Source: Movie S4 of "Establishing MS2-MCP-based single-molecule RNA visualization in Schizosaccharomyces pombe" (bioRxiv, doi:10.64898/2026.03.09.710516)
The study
The authors express the MS2 coat protein (MCP), fused to the green fluorescent protein tandem StayGold (tdSG), from different constitutive promoters in living Schizosaccharomyces pombe, and test which versions are suitable for imaging RNAs that carry MS2 stem-loops.

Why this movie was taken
It tests one promoter, the short cdc2 promoter. Top panel: cells whose mad2 gene carries 24 MS2 stem-loops in its 3'UTR and a GFP tag made non-fluorescent by mutation. Bottom panel: control cells with the same MCP-tdSG but no MS2 stem-loops. Green is MCP-tdSG, whether bound to RNA or unbound; the fusion also carries a nuclear localization signal. The first frame is a transmitted-light view of the cells; the others are green fluorescence, shown as maximum intensity projections of deconvolved widefield Z-stacks. Stacks were taken every 5 s at 30 °C; the printed clock runs from 0 to 250 s. No scale bar is shown.

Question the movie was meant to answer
How is the green signal distributed in cells with and without MS2-tagged mRNA, and how does it behave over time?

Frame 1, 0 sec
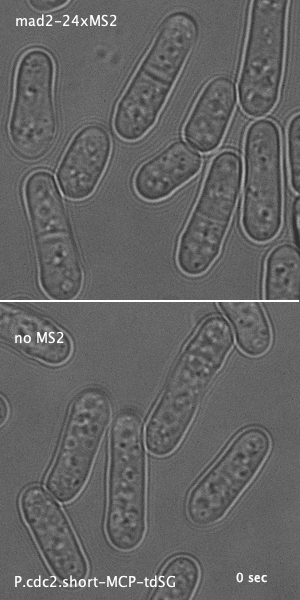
These fission yeast cells carry a two-part RNA reporter. MCP binds MS2 RNA hairpins as a dimer, so one mad2 mRNA with 24 hairpins could gather dozens of MCP-tdSG molecules and stand out as a bright point above the unbound protein. The nuclear localization signal should draw free MCP into the nucleus and lower the cytoplasmic background, while tagged mRNAs made there are exported for translation. mad2 encodes a spindle checkpoint protein, and in other work its mRNA is scarce, with only a few copies per cell. The short cdc2 promoter therefore has to supply enough MCP to coat these mRNAs without flooding the cell or making MCP clump. The no-MS2 cells test whether any spots need the hairpins.

Both strains look healthy and are at mixed cell-cycle stages: smooth, intact rods with granular cytoplasm. Three mad2-24xMS2 cells have a septum across the middle, so mitosis is over and the daughters are being walled apart. Two short cells touching end to end, one with a blunt end at the contact, are probably newly separated sisters. The control cells in view are mostly longer and show no clear septum. Transmitted light cannot reveal where MCP or mRNA is.

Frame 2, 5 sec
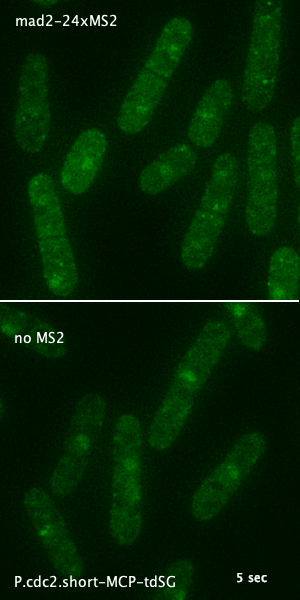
The cells make enough MCP-tdSG to fill the whole cytoplasm, at levels that differ nearly twofold between tagged cells, and its nuclear localization signal concentrates it only partly. The lower cytoplasmic background I anticipated is therefore incomplete in both strains. Most control cells have one brighter patch near mid-cell, probably the nucleus, and it stands out more from the cytoplasm than in tagged cells. Its compact, uneven shape could mean that MCP favours part of the nucleus, perhaps the nucleolus, but no marker confirms this. One long control cell instead has two patches flanking mid-cell, about a fifth of the cell length apart, so it may be dividing its nucleus. The septated mad2-24xMS2 cells fit two daughter nuclei, most clearly where each half has its own patch, and the septum excludes the protein.

Several mad2-24xMS2 cells also contain small, sharp points scattered outside any obvious nuclear patch, notably a long cell and a septated one. These are candidate single mad2 mRNAs coated with MCP. Control cells largely lack scattered points, although one has a compact bright spot near its middle, so brightness alone does not prove RNA. Not every tagged cell shows clear points, as expected for a scarce mRNA.

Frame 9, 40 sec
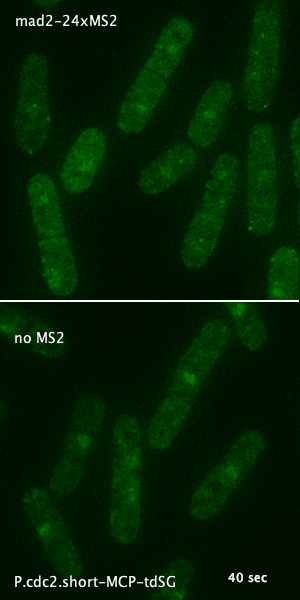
The mad2-24xMS2 cells move their candidate mRNPs through the cytoplasm so quickly that most points cannot be followed from one 5-s stack to the next. The septated cell loses the points beside its septum, while the long cell near it, almost free of points at 5 s, shows them at changing sites along its sides and ends with one at a pole. This looks like diffusion of single mRNAs coated with MCP, with no consistent direction. A point that disappears need not mean mRNA decay: an mRNP moving while its Z-stack is taken can blur or be missed.

The single nuclear patches, by contrast, stay near mid-cell, and the control cell's compact spot remains within its patch, so it is probably MCP held in a nuclear structure, not a roaming RNA. The two-patch control cell behaves differently: its patches part from about a fifth to a quarter of the cell length while the cell keeps its length. This is most simply a nucleus being pulled apart in anaphase B, with MCP staying in the daughters as expected for the closed mitosis of fission yeast (PMC4813296). Control cells still lack clear mobile points, which strengthens the case that these need the MS2 hairpins. The septa persist, and both strains dim by only a few percent.

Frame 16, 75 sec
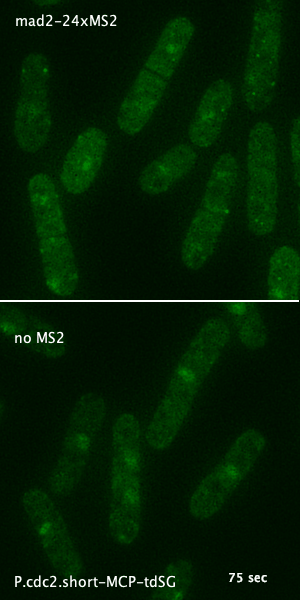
The mad2-24xMS2 cells keep a small, mobile pool of candidate mRNPs, usually only a few clear points per cell at once, which fits the mean of three to four mad2 mRNAs per cell found by single-molecule FISH (PMC9340482). The pool looks uneven, as one long cell at the edge of the view shows more points, while the brightest short cell shows almost none, either because it holds few mRNAs or because its stronger unbound MCP hides them. The septated cell near the unseptated long one repeatedly shows a point in the same daughter, which ends at the cell edge by the septum. It may be one mRNP wandering within that compartment, but 5-s gaps leave its identity uncertain. The long cell shows points at one pole, then mid-cell, then back near that pole, where two or three are visible late on. This return argues against steady transport to the tip and fits confined diffusion, although brief directed moves cannot be excluded.

A short cell loses its clear point after one appears at its edge; decay and missed detection remain indistinguishable. Single control patches stay put but vary in sharpness, so the compact spot may be a changing MCP-rich region rather than a fixed body. In the anaphase control cell the two patches move apart only slowly here, reaching just over a quarter of the cell length. No comparable roaming points appear in the controls.

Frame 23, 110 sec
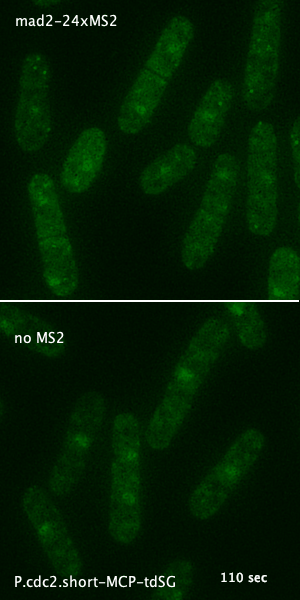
The mad2-24xMS2 cells keep redistributing candidate mRNPs through the cytoplasm, and individual cells now gain points as readily as they lose them. In the touching pair of short cells, one shows points beside its nuclear patch, then near its free end 5 s later, then at several sites, and finally almost none. Its partner loses clear points for a few stacks and then shows one away from its nuclear patch. Such quick returns favour mRNPs that briefly escape detection over mRNA decay and replacement, though export of a new mRNA cannot be excluded for any one point.

The long unseptated cell shows points low, then mid-cell, and ends with one at the opposite pole, which further supports diffusion without a preferred destination. No tagged cell shows a persistent, intense nuclear spot that would suggest an active mad2 transcription site.

One control cell is clearly in anaphase: its two nuclear patches separate fastest in this interval, from just over a quarter to about a third of the cell length, as an elongating spindle would push them. The other control patches stay near mid-cell. Both strains have lost nearly a fifth of their starting fluorescence in parallel, most simply by photobleaching.

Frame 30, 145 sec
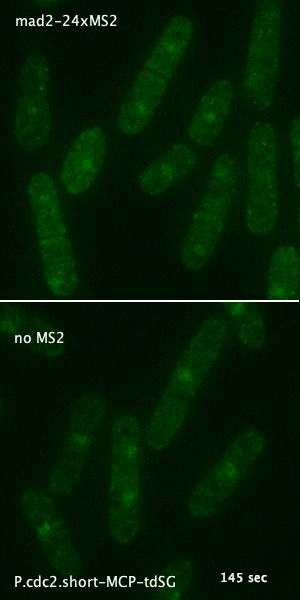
The mad2-24xMS2 mRNPs keep exploring the whole cytoplasm, and one short cell shows how fast. In the touching pair, the partner that lacked points shows one at its edge near the contact, then points near its nuclear patch, then again at that edge, and late on one at its free end, before almost none remain. If some of these are one mRNP, it would have to travel roughly half to one cell width between stacks. Diffusion of a few tenths of a µm² per second would probably suffice for the shorter moves without motors; it is somewhat faster than the 0.10 µm² per second measured for cytoplasmic mRNA in another cell type (PMC6913125). The longest jumps may instead be different mRNPs coming into view.

Its sister similarly loses and regains points. A nearby septated cell briefly shows a sharp point beside one daughter's nuclear patch; this could be a recently exported mRNA, but a passing one fits equally well.

The single control patches stay anchored, without roaming points. In the dividing control cell the two patches, probably daughter nuclei, continue to part more slowly, from about 33% to 35% of the cell length, and no septum has formed between them. Spindle elongation therefore seems to go on, at a reduced rate.

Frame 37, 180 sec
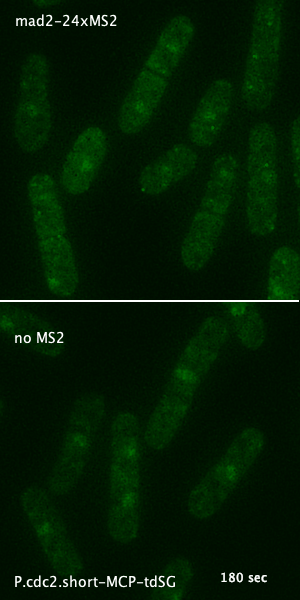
The mad2-24xMS2 cells show why a single snapshot undercounts their mRNA. One of the touching short cells goes from almost no clear points to one near the contact, then about three in that half 5 s later. Next it shows points on both sides of its nuclear patch, and it ends with a sharp one at its free tip. Making and losing mRNAs this quickly is implausible, since mad2 mRNA has a half-life of about 8 min (PMC9340482), so the mRNPs were probably present throughout and detected only when they moved slowly enough during a stack. The peak of about three is therefore a better lower limit on this cell's copy number than any typical frame.

The tip point appears only at the end, so it shows that an mRNP can reach the pole, not that it anchors there. Neighbouring tagged cells also change their points without a shared direction.

Most control cells keep only their fixed nuclear patches, while the dividing one moves its pair further apart, to nearly two fifths of the cell length. Both strains have now lost about 30% of their fluorescence at the same rate. This fits photobleaching under repeated Z-stacks, despite StayGold's known photostability, rather than a response to the tagged RNA.

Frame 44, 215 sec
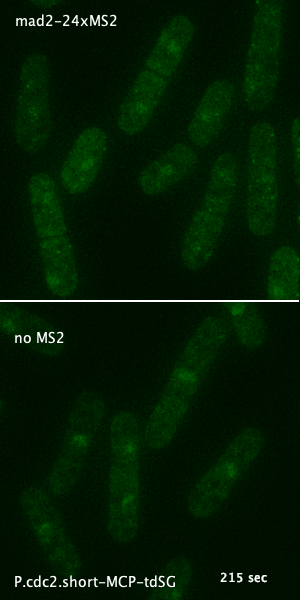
The mad2-24xMS2 mRNPs visit the cell pole without settling there. In the touching short cell, the sharp tip point is gone within 5 s. Points return near that end, several occupy the free half at 210 s, and almost none stand out at 215 s. Diffusing mRNPs reaching the end of their compartment explain this better than tip anchoring. The nearby long unseptated cell shows several points around mid-cell at 185 s, then a group in its far half at 200 s, then points back near mid-cell, again with no lasting destination.

The short cell's sister looks somewhat different: a point recurs beside or just below its nuclear patch in most stacks until 210 s. This could be one slower mRNP, perhaps loaded with ribosomes or hindered near the nucleus, or different mRNPs passing through.

Control cells still lack roaming points, so these continue to depend on the hairpins. Their single patches stay near mid-cell, while the dividing cell's pair creeps a little further apart, to about 41% of the cell length, as separation slows.

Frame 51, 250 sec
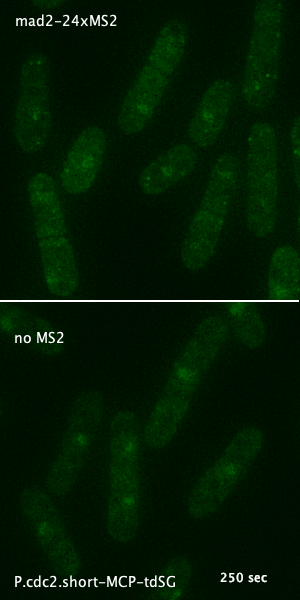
The mad2-24xMS2 cells end as they began, with a few mRNPs each that roam the cytoplasm, though one point now lingers. In the long unseptated cell, a point sits at the same shoulder near one pole at 225 s and is there, often faintly, through 250 s. It could be an mRNP temporarily hindered near the cortex, or several visiting in turn.

The touching short cell still fluctuates: an edge point at 225 s, points in and beside its nuclear patch at 240 s, almost none at 245 s, then two in its free half at 250 s. The neighbouring long tagged cell goes from few points to several by 230 s, again suggesting variable detection more than mRNA turnover.

Most control cells keep anchored nuclear patches without comparable roaming points. The dividing control cell ends with its patches about 42% of the cell length apart, roughly twice their distance at 5 s, and still without a visible septum. Both strains finish more than a third dimmer than they started. Overall, this promoter seems to supply enough MCP to reveal hairpin-dependent mRNPs, but its nuclear enrichment remains unsuitable as evidence of RNA.

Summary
Fission yeast make enough MCP-tdSG from the short cdc2 promoter to fill the cytoplasm, and the nuclear localization signal concentrates it only partly. Where mad2 mRNA carries hairpins, many MCP copies should gather on one molecule and lift it above this background. From 5 s, mad2-24xMS2 cells show a few small cytoplasmic points, probably single mRNPs. They change position between most 5-s stacks, visiting mid-cell, sides and poles without shared direction, which suggests confined diffusion. One short cell goes from almost no clear points to about three within 10 s (145–155 s), has a sharp tip point at 180 s, and loses it within 5 s. As mad2 mRNA has a half-life of about 8 min (PMC9340482), intermittent detection explains this better than synthesis and decay. One point lingers near a pole from 225 to 250 s. Most control cells keep anchored, probably nuclear, patches. One control cell instead divides its nucleus: its two patches part from about 20% to 42% of the cell length, most simply anaphase B. Septa persist in the septated tagged cells. Fluorescence falls by more than a third by 250 s, in parallel in both strains, most simply by photobleaching.

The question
The movie answers the distribution question clearly and the dynamics question partly. Both strains have diffuse cytoplasmic MCP and brighter, probably nuclear patches. Only mad2-24xMS2 cells show clear roaming points, for example at 40, 110, 180 and 250 s, while control cells at those times show only nuclear patches. Tagged cells differ, and the brightest short cell shows almost no points. Mobile points therefore depend on the tagged mad2 gene, most simply on its hairpins, whereas a stationary bright patch is not evidence of RNA. The points redistribute within seconds; the patches stay put or, in the dividing cell, part slowly and steadily. The 5-s interval, blurring during stacks and fading prevent secure tracking, copy counting or lifetime measurement, and single-mRNA identity was not tested independently.

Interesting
1. Control nuclei stand out more: the peak is about 1.9–2.6 times the cytoplasm, against 1.4–1.8 in tagged cells. The pak1-promoter movie leans the same way, but the dimmer lon1 and mad3 movies overlap. Hairpin RNA could carry MCP out of the nucleus, but three to four mRNAs per cell (PMC9340482) may be too few, and cell-cycle stage could differ. Low confidence. Measure nuclear/cytoplasmic ratios in stage-matched cells, with an export block.

2. The control patches are compact, about a third of the cell width across, and uneven, so MCP may favour a subnuclear region, perhaps the nucleolus. Moderate confidence in substructure, low in identity. Image with nucleolar and nuclear-envelope markers.

3. The control cell's patches separate at roughly 0.7 µm/min if it has the usual mitotic length of 13.3 µm (PMC6391065), slowing late. This is plausible for anaphase B, and MCP stays in both patches, as expected in a closed mitosis. High confidence in separation, moderate in anaphase B. Add a tubulin or spindle-pole marker.

4. Some points seem slower: one recurs beside a short cell's nuclear patch until 210 s, another lingers near a pole (225–250 s). Ribosome loading, hindrance or successive visitors could explain this. Low confidence. Track faster in single planes, with puromycin to release ribosomes, and check identity and copy number by single-molecule FISH.

